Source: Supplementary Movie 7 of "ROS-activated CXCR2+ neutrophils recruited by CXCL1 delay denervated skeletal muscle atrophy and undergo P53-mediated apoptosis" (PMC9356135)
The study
The authors cut the sciatic nerve on one side in mice, which denervates the gastrocnemius muscle without injuring it directly, and ask whether neutrophils are involved in what happens in the muscle afterwards.

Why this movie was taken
It is one of a series of intravital movies covering times from the first hours to 14 days after denervation; the label Den-7d marks this one as 7 days. The exposed gastrocnemius of an isoflurane-anaesthetised mouse (presumably wild-type C57BL/6; not stated for this movie) was filmed by spinning-disk confocal microscopy. Red: anti-PECAM-1, given intravenously, marks blood vessels. Blue: fluorescent anti-Ly6G (1A8), marks neutrophils. Other movies in the set use green FITC-albumin; no green tissue signal is evident in the frames checked here. Single panel. The yellow arrow is not explained for this movie. Frame interval and duration are not stated. Scale bar 20 µm.

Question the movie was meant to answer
Are Ly6G-labelled cells seen in the muscle at this time, where are they relative to the vessels, and how do they behave?

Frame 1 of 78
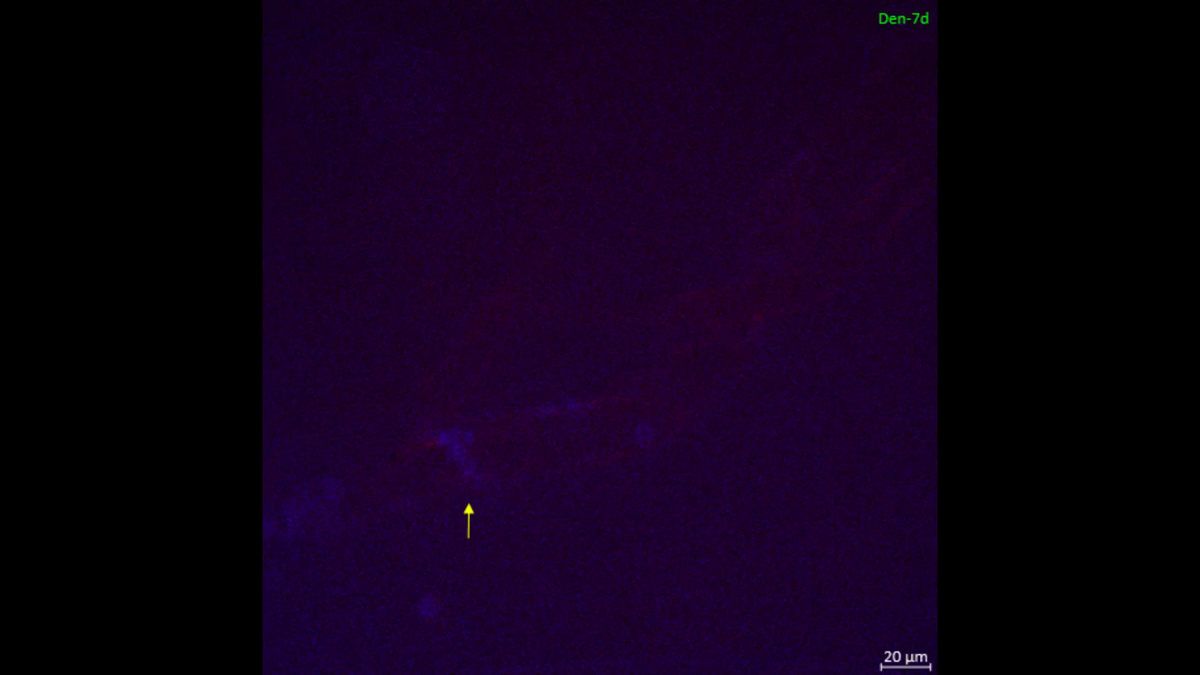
Skeletal muscle is supplied by capillaries and small venules, whose endothelial cells carry PECAM-1 at their junctions. Neutrophils normally pass through in the blood; in inflamed tissues, they slow on activated venular endothelium, adhere, crawl and may cross the wall. Cutting the sciatic nerve silences the gastrocnemius and starts atrophy without wounding it, so any neutrophil recruitment would have to come from signals produced by denervation, probably from fibres, endothelium or resident macrophages. The movie asks whether neutrophils are present a week later, and whether they flow, adhere or leave the vessels.

At day 7, Ly6G-positive cells are present and associated with a vessel. Two faint PECAM-1 lines, about 20 µm apart, probably mark opposite walls of a venule. By the arrow, an irregular Ly6G-positive body about 25 µm long reaches from one line to the other, too long for one rounded neutrophil, so either one spread cell or two or three touching. More signal is drawn out along the upper wall, as expected of flattened adherent cells, though it lies so close to the PECAM-1 line that its side of the endothelium cannot be told. A rounded cell about 8 µm across sits nearer the lower wall. The bright round spot away from the vessel is not counted as a cell: the same spot lies at the same place in the field in the day-14 movie, so it is an imaging artefact. Adhesion and crawling cannot be judged from one frame.

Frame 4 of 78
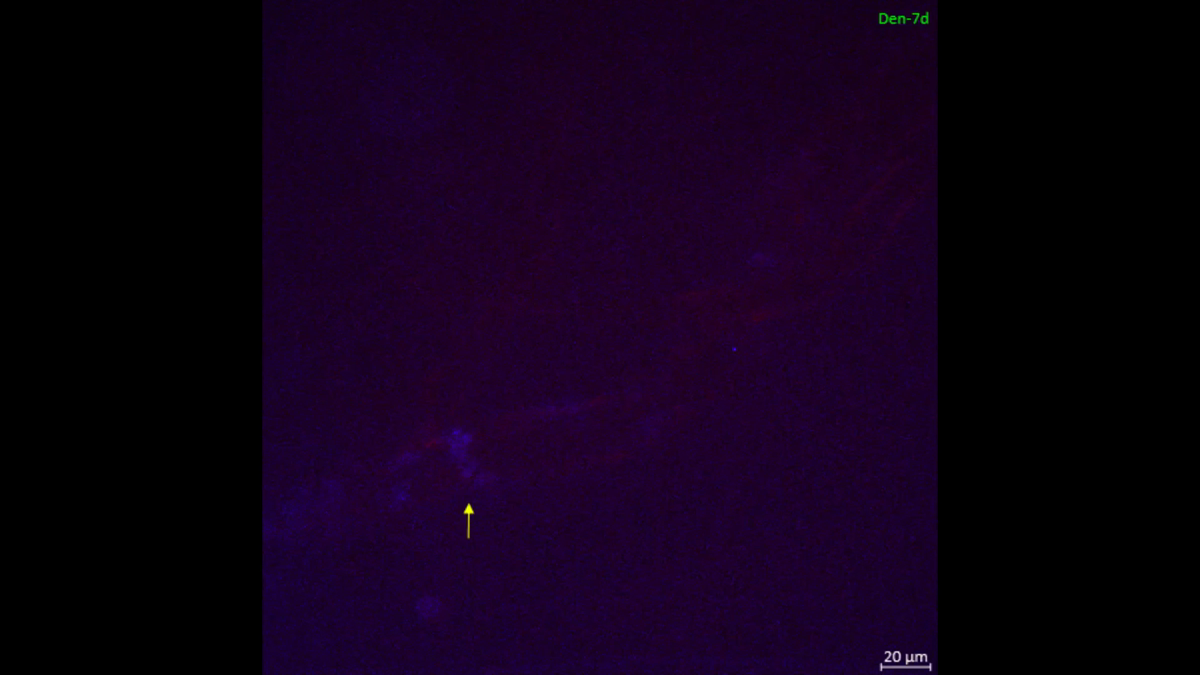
The Ly6G-positive body by the arrow is being held in the vessel rather than carried by blood: it keeps its place across the lumen through every frame while its outline changes. Its upper end draws in by a few micrometres on one side, and its lower part now looks divided into lobes near the opposite wall. This fits arrested neutrophils reshaping while attached, and slightly favours several touching cells over one spread cell. Integrin-mediated adhesion is the probable anchor, but the movie does not show it, and a neutrophil plug in slow flow could look similar.

Two more Ly6G-positive patches appear beside the cluster, one along the upper wall and one near the lower. Both are new in this frame, just as the rounded cell near the lower wall fades and the PECAM-1 pattern shifts, so a focus change could explain them as well as arriving cells. No neutrophil is seen crossing the wall.

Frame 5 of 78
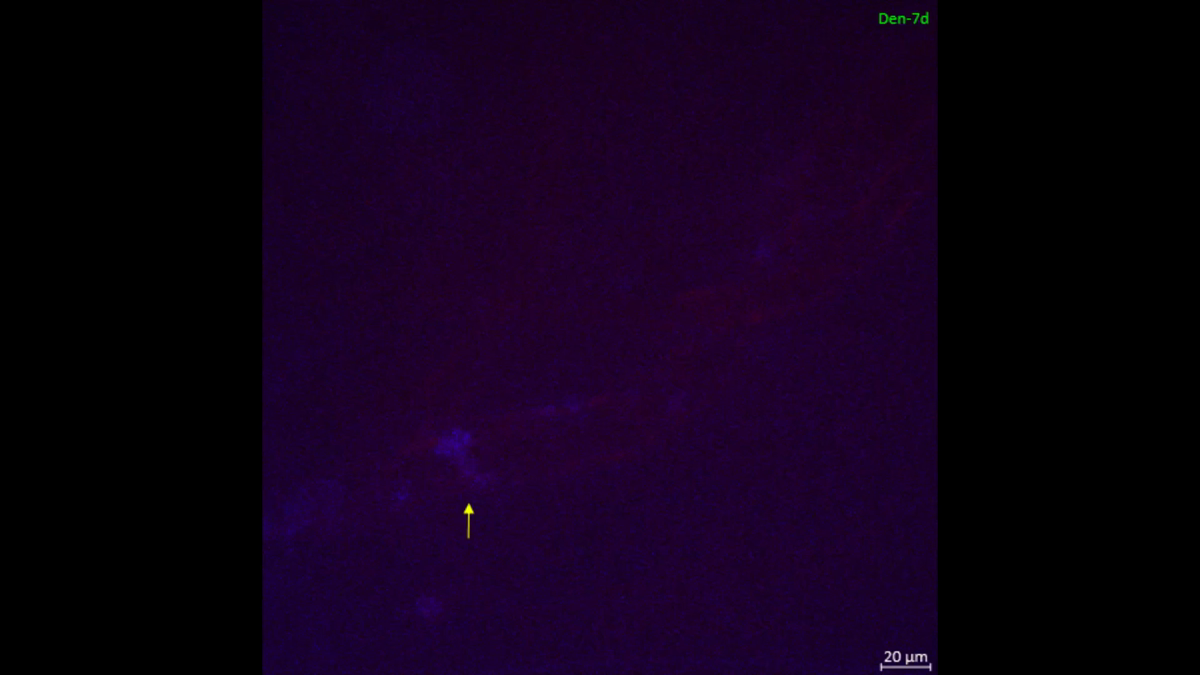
A neutrophil probably arrives along the upper wall and joins the cluster. The Ly6G-positive patch just upstream leaves its place, and the cluster's upper part widens by about 5 µm on that side, up to the nearby PECAM-1-positive wall segment. The Ly6G signal there rises by roughly half, which is easier to explain by an added cell than by one attached cell spreading, although an actin-driven protrusion or a focus shift could contribute. The lower part stays connected and looks narrower.

The rounded cell near the lower wall also seems to move: it is gone from its former place, and a similar faint cell sits about 14 µm farther on, where the vessel bends. Both displacements point the same way, which is probably the direction of flow.

The patch near the lower wall keeps its position, which favours a retained cell over one passing in the blood. Farther along the upper wall, the drawn-out signal now resolves into two small bodies, perhaps two adherent cells. No neutrophil is seen crossing the wall.

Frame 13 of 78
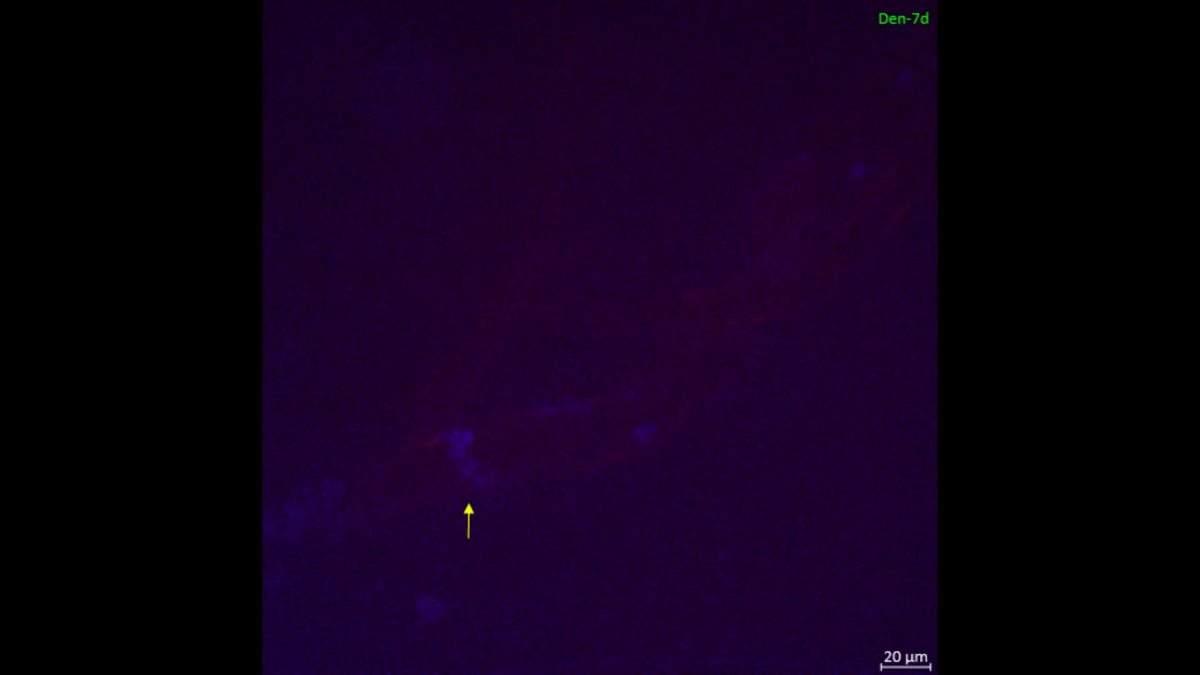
The neutrophil that joined the cluster probably rolls around it and leaves along the lower wall. The cluster's broad upper extension goes first, then its lower foot swells for two frames and shrinks back just as a Ly6G-positive body appears along the lower wall, almost 30 µm beyond the foot. That body advances away from the arrow by about 19, 14, 7 and then only 1 µm per frame, ending as a rounded cell about 8 µm across beside the wall. If this is one cell, it touched the attached neutrophils for only a few frames, and its later slowing fits rolling, in which selectin bonds form and break near the endothelium. Identities between frames are inferred and the interval is unknown.

Farther on, another Ly6G-positive spot advances the same way in uneven steps, and a second lies behind it. The shared direction probably reveals the blood flow.

The cluster keeps a narrow, lobed column across the lumen, so some neutrophils stay arrested while others travel. The upstream lower-wall patch has vanished; it may have moved on or left focus. The upper-wall cells stay put, and no crossing is seen.

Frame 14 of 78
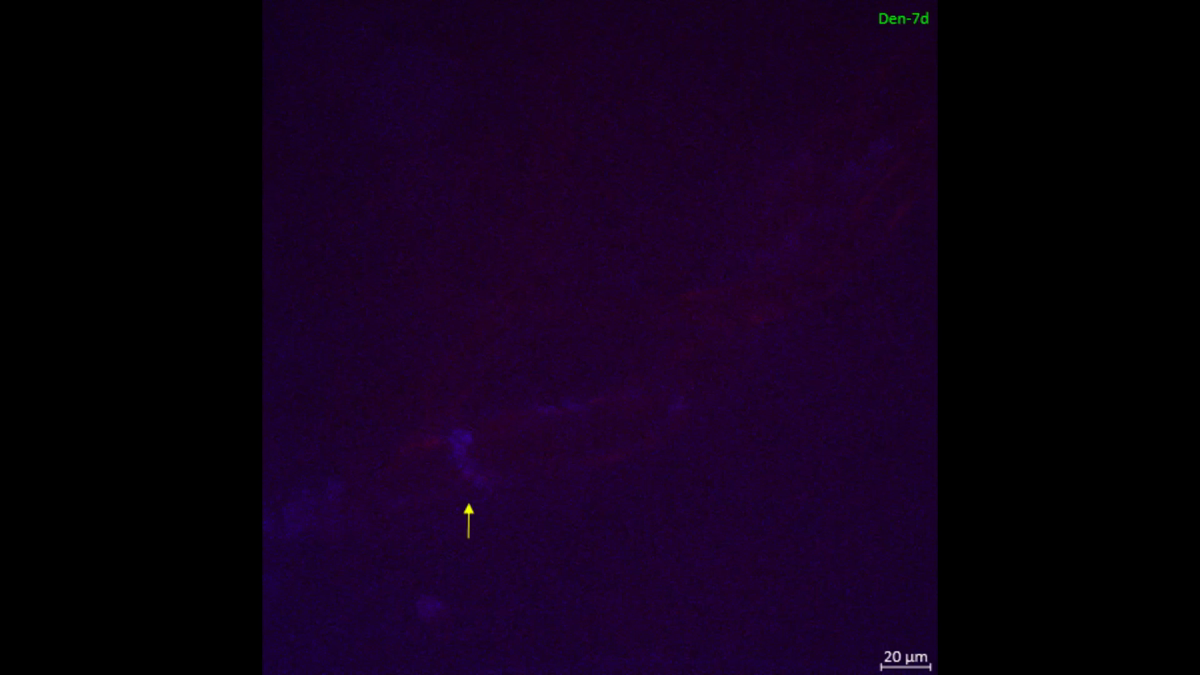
The travelling neutrophil was only paused, not firmly arrested: the rounded cell that had almost stopped beside the lower wall is gone from that spot, and a fainter Ly6G-positive cell now sits about 17 µm farther from the arrow, where the vessel bends. If this is the same cell, it broke its hold and moved nearly two cell diameters in one interval, as expected when selectin bonds give way under flow and leave too few integrin bonds to stop it. Its fading may mean that it left the focal plane, and replacement by another cell cannot be excluded.

Farther along, a Ly6G-positive spot also appears to advance by about 13 µm in the same direction, which strengthens the case that this is the flow direction. A faint new spot lies behind it.

The cluster by the arrow stays attached, losing only a thin side extension, so whatever anchors it outlasts the contacts of the moving cells. The upper-wall cells also remain in place.

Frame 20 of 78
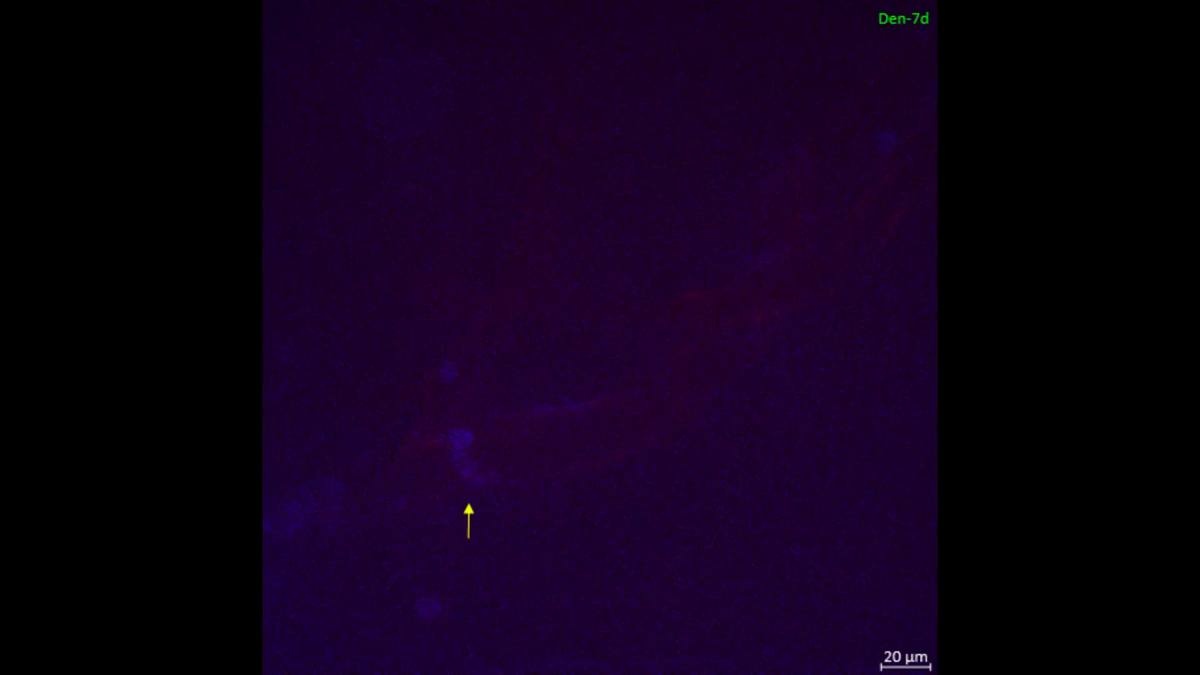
Neutrophils keep rolling through the vessel past the arrested ones, and another route brings more in. Far beyond the cluster, one Ly6G-positive cell advances about 5 µm per frame and then about 10 µm, still away from the arrow, while a cell ahead of it slows as it nears the field edge. These short, uneven steps support selectin-dependent rolling over free flow. The cell at the bend pauses, moves on by several micrometres, then fades, perhaps leaving focus.

A new rounded cell appears above the main vessel and creeps about 12 µm toward it, by slightly less each frame. It then fades, and a similar cell is seen roughly 55 µm nearer the cluster: either the same cell, released into faster flow, or a second one. Both positions fall between two faint PECAM-1 lines about 12 µm apart that lead down to the main vessel beside the cluster, so these cells are probably inside a side branch rather than in the tissue. Blood would then converge here, as in a venule.

The cluster and the upper-wall cells stay put.

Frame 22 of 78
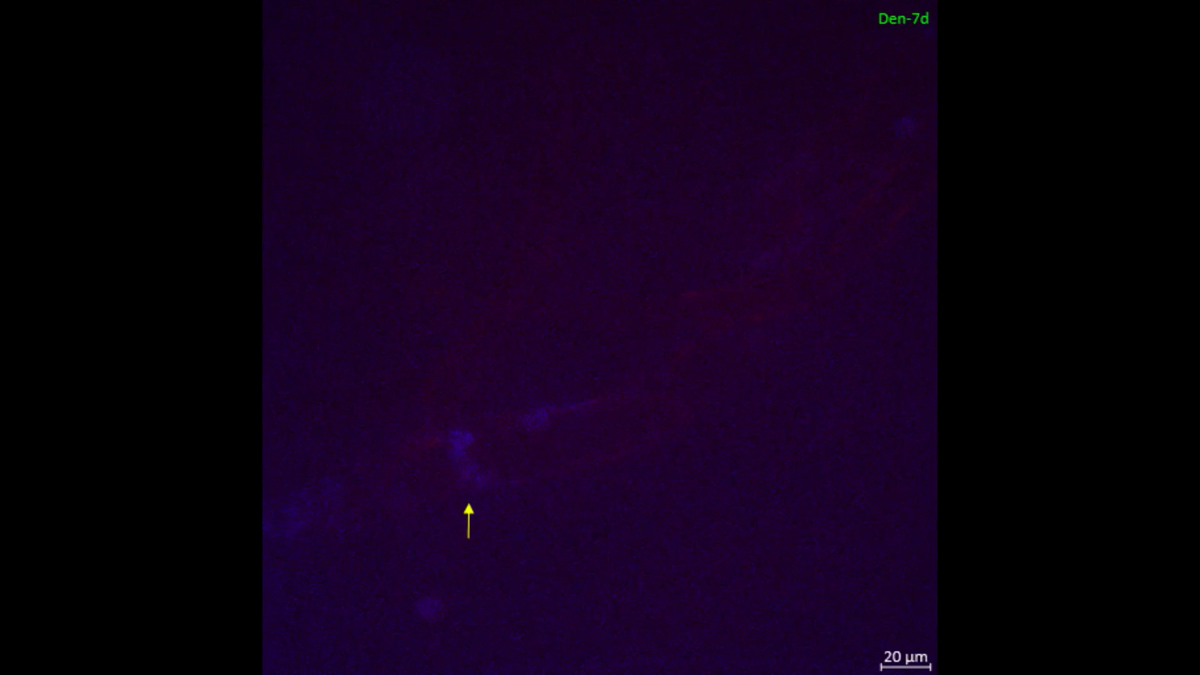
A neutrophil probably passes from the side branch into the main vessel and slows beside the cells already attached there. The rounded Ly6G-positive cell just above the cluster disappears from its place, and one frame later a similar cell sits about 40 µm farther downstream, against the luminal side of the upper wall and touching the drawn-out signal. If it is the same cell, its path supports converging flow, as in a venule. A different cell arriving from upstream or from another focal plane would look the same. Attached neutrophils can help capture passing ones in other inflamed venules, but one frame of contact does not show that here.

Near the field edge, the leading cell still advances, by about 6 µm and then 4 µm, so it is slowing without arresting. The cluster stays anchored while its upper end becomes more clearly two-lobed, either by reshaping or because separate cells are resolving.

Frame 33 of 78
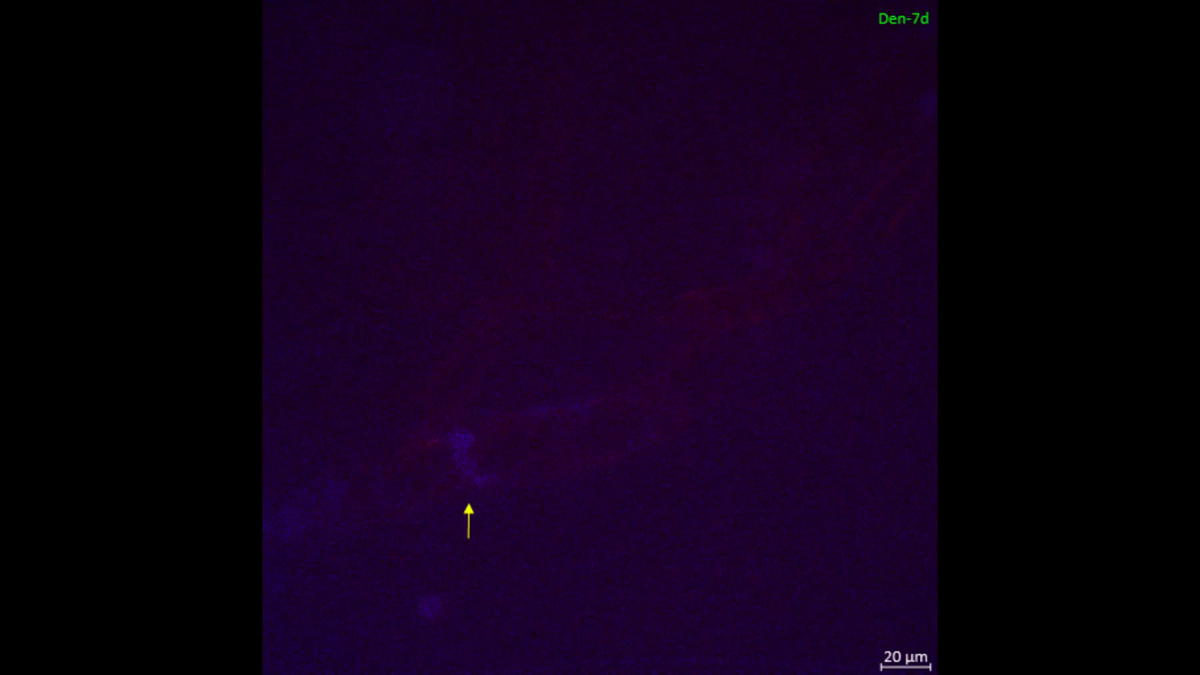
The cell that slowed beside the attached neutrophils did not join them. It is gone from the upper wall soon after, while the drawn-out signal there remains, so the contact was brief and gives no support for capture by neighbours.

Near the field edge, a rolling neutrophil instead catches up with a stalled one and stops there. A second rounded Ly6G-positive cell appears behind the leader, which has slowed to about 2 µm per frame or less, and advances steadily by 8–10 µm per frame until the two touch. Their joined signal then creeps only about 6 µm over the next six frames, until one body remains by the wall, the other probably having left the field. The leader may obstruct the follower, or both may have met slower flow or stickier endothelium. Upstream, a fainter cell keeps its place where the vessel widens past the bend, so retention is not confined to the arrow.

The cluster still bridges the lumen, with its lower foot on the lower wall. Its upper end briefly broadens upstream, then draws back; a faint spot lay just upstream one frame earlier, so a passing cell touching it is more likely than a protrusion. Smaller spots in the lumen also come and go, so blood probably still gets past. No neutrophil crosses the wall.

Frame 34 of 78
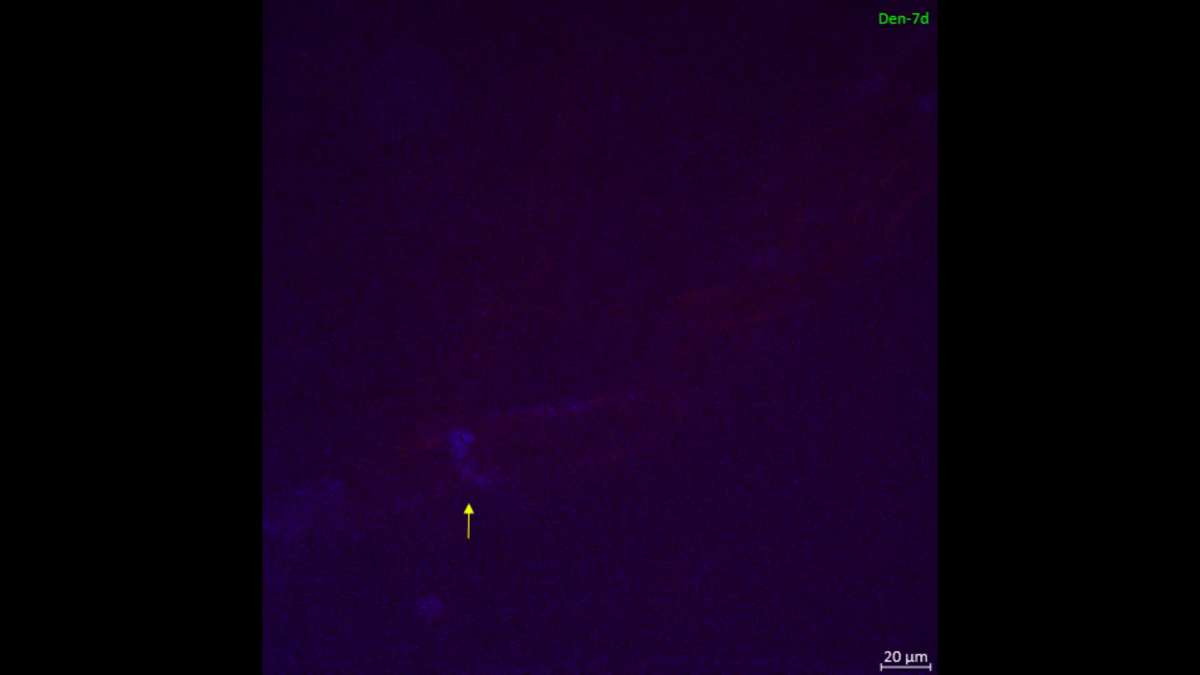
The arrested neutrophils hold their place, and the cluster now looks more like separate cells in contact than one cell stretched across the lumen. Its upper end reads as a rounded body about 9 µm wide, the size of one neutrophil, with a dimmer centre. A narrower, fainter waist links it to the foot on the lower wall. Anti-Ly6G binds the cell surface, so a bright rim is expected of a single cell in optical section, though at this signal level the dim centre could be noise. The upper cell may have rounded up, but the upper-wall signal also resolves into small spots, so sharper focus could explain both.

Faint PECAM-1 lines again run from above toward the cluster, consistent with the side branch joining here. Disturbed flow at such a junction might favour retention, but that is a guess. The cell near the field edge and the faint one past the bend barely move. A very faint Ly6G-positive streak appears along the upper wall on the approach to the field edge, too weak to read as a cell from one frame.

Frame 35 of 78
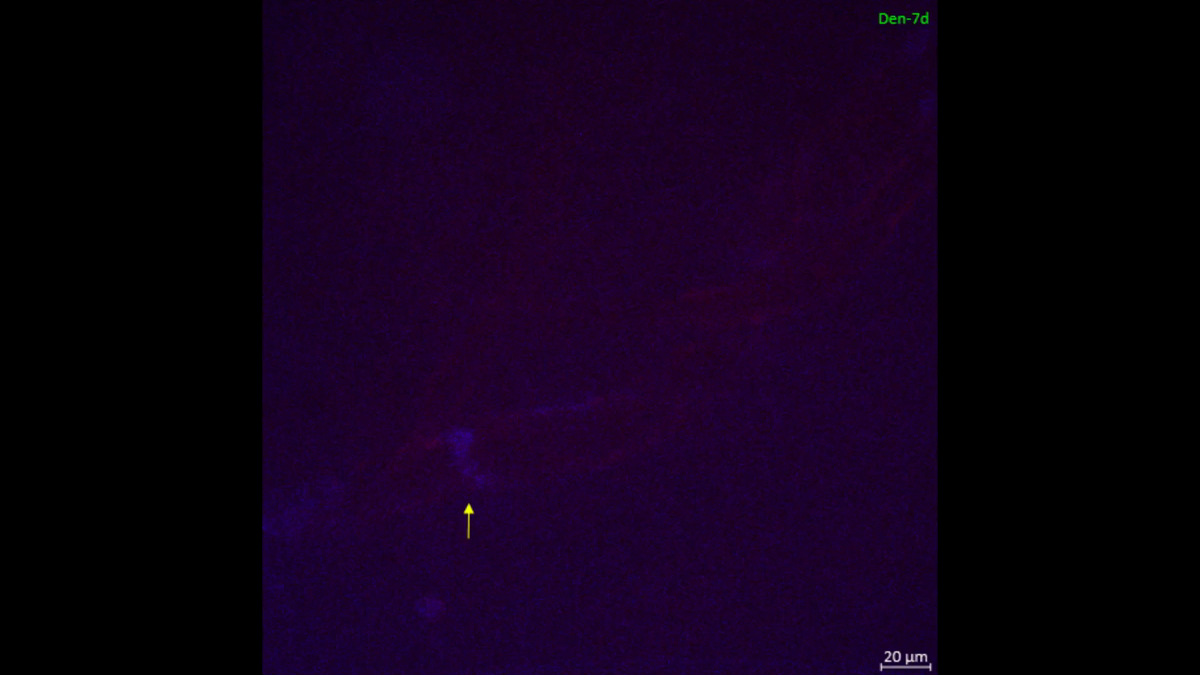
A travelling neutrophil reaches the upper wall near the field edge. The faint Ly6G-positive streak on the approach is gone, and a brighter, compact Ly6G-positive body now sits about 20 µm farther along the same wall, in the direction of flow. If it is the same cell, it covered more than two cell diameters in one interval, a long step for rolling here, and one frame cannot tell whether it will stop. The cell already held near the field edge lies by the opposite wall and has barely moved, as has the faint one past the bend.

The cluster by the arrow still spans the lumen, with its foot on the lower wall. The dim centre of its upper body has filled in, so the bright-rim appearance was probably noise or a focus effect. Several cells in contact remains plausible, but this frame does not add support.

The upper-wall neutrophils again form a thin, nearly continuous Ly6G-positive strip, roughly 25 µm long, closely following the PECAM-1 line. Its length suggests more than one flattened cell lying end to end. The change from spots to strip probably reflects focus rather than spreading, because the PECAM-1 line also looks sharper here. No cell crosses the wall.

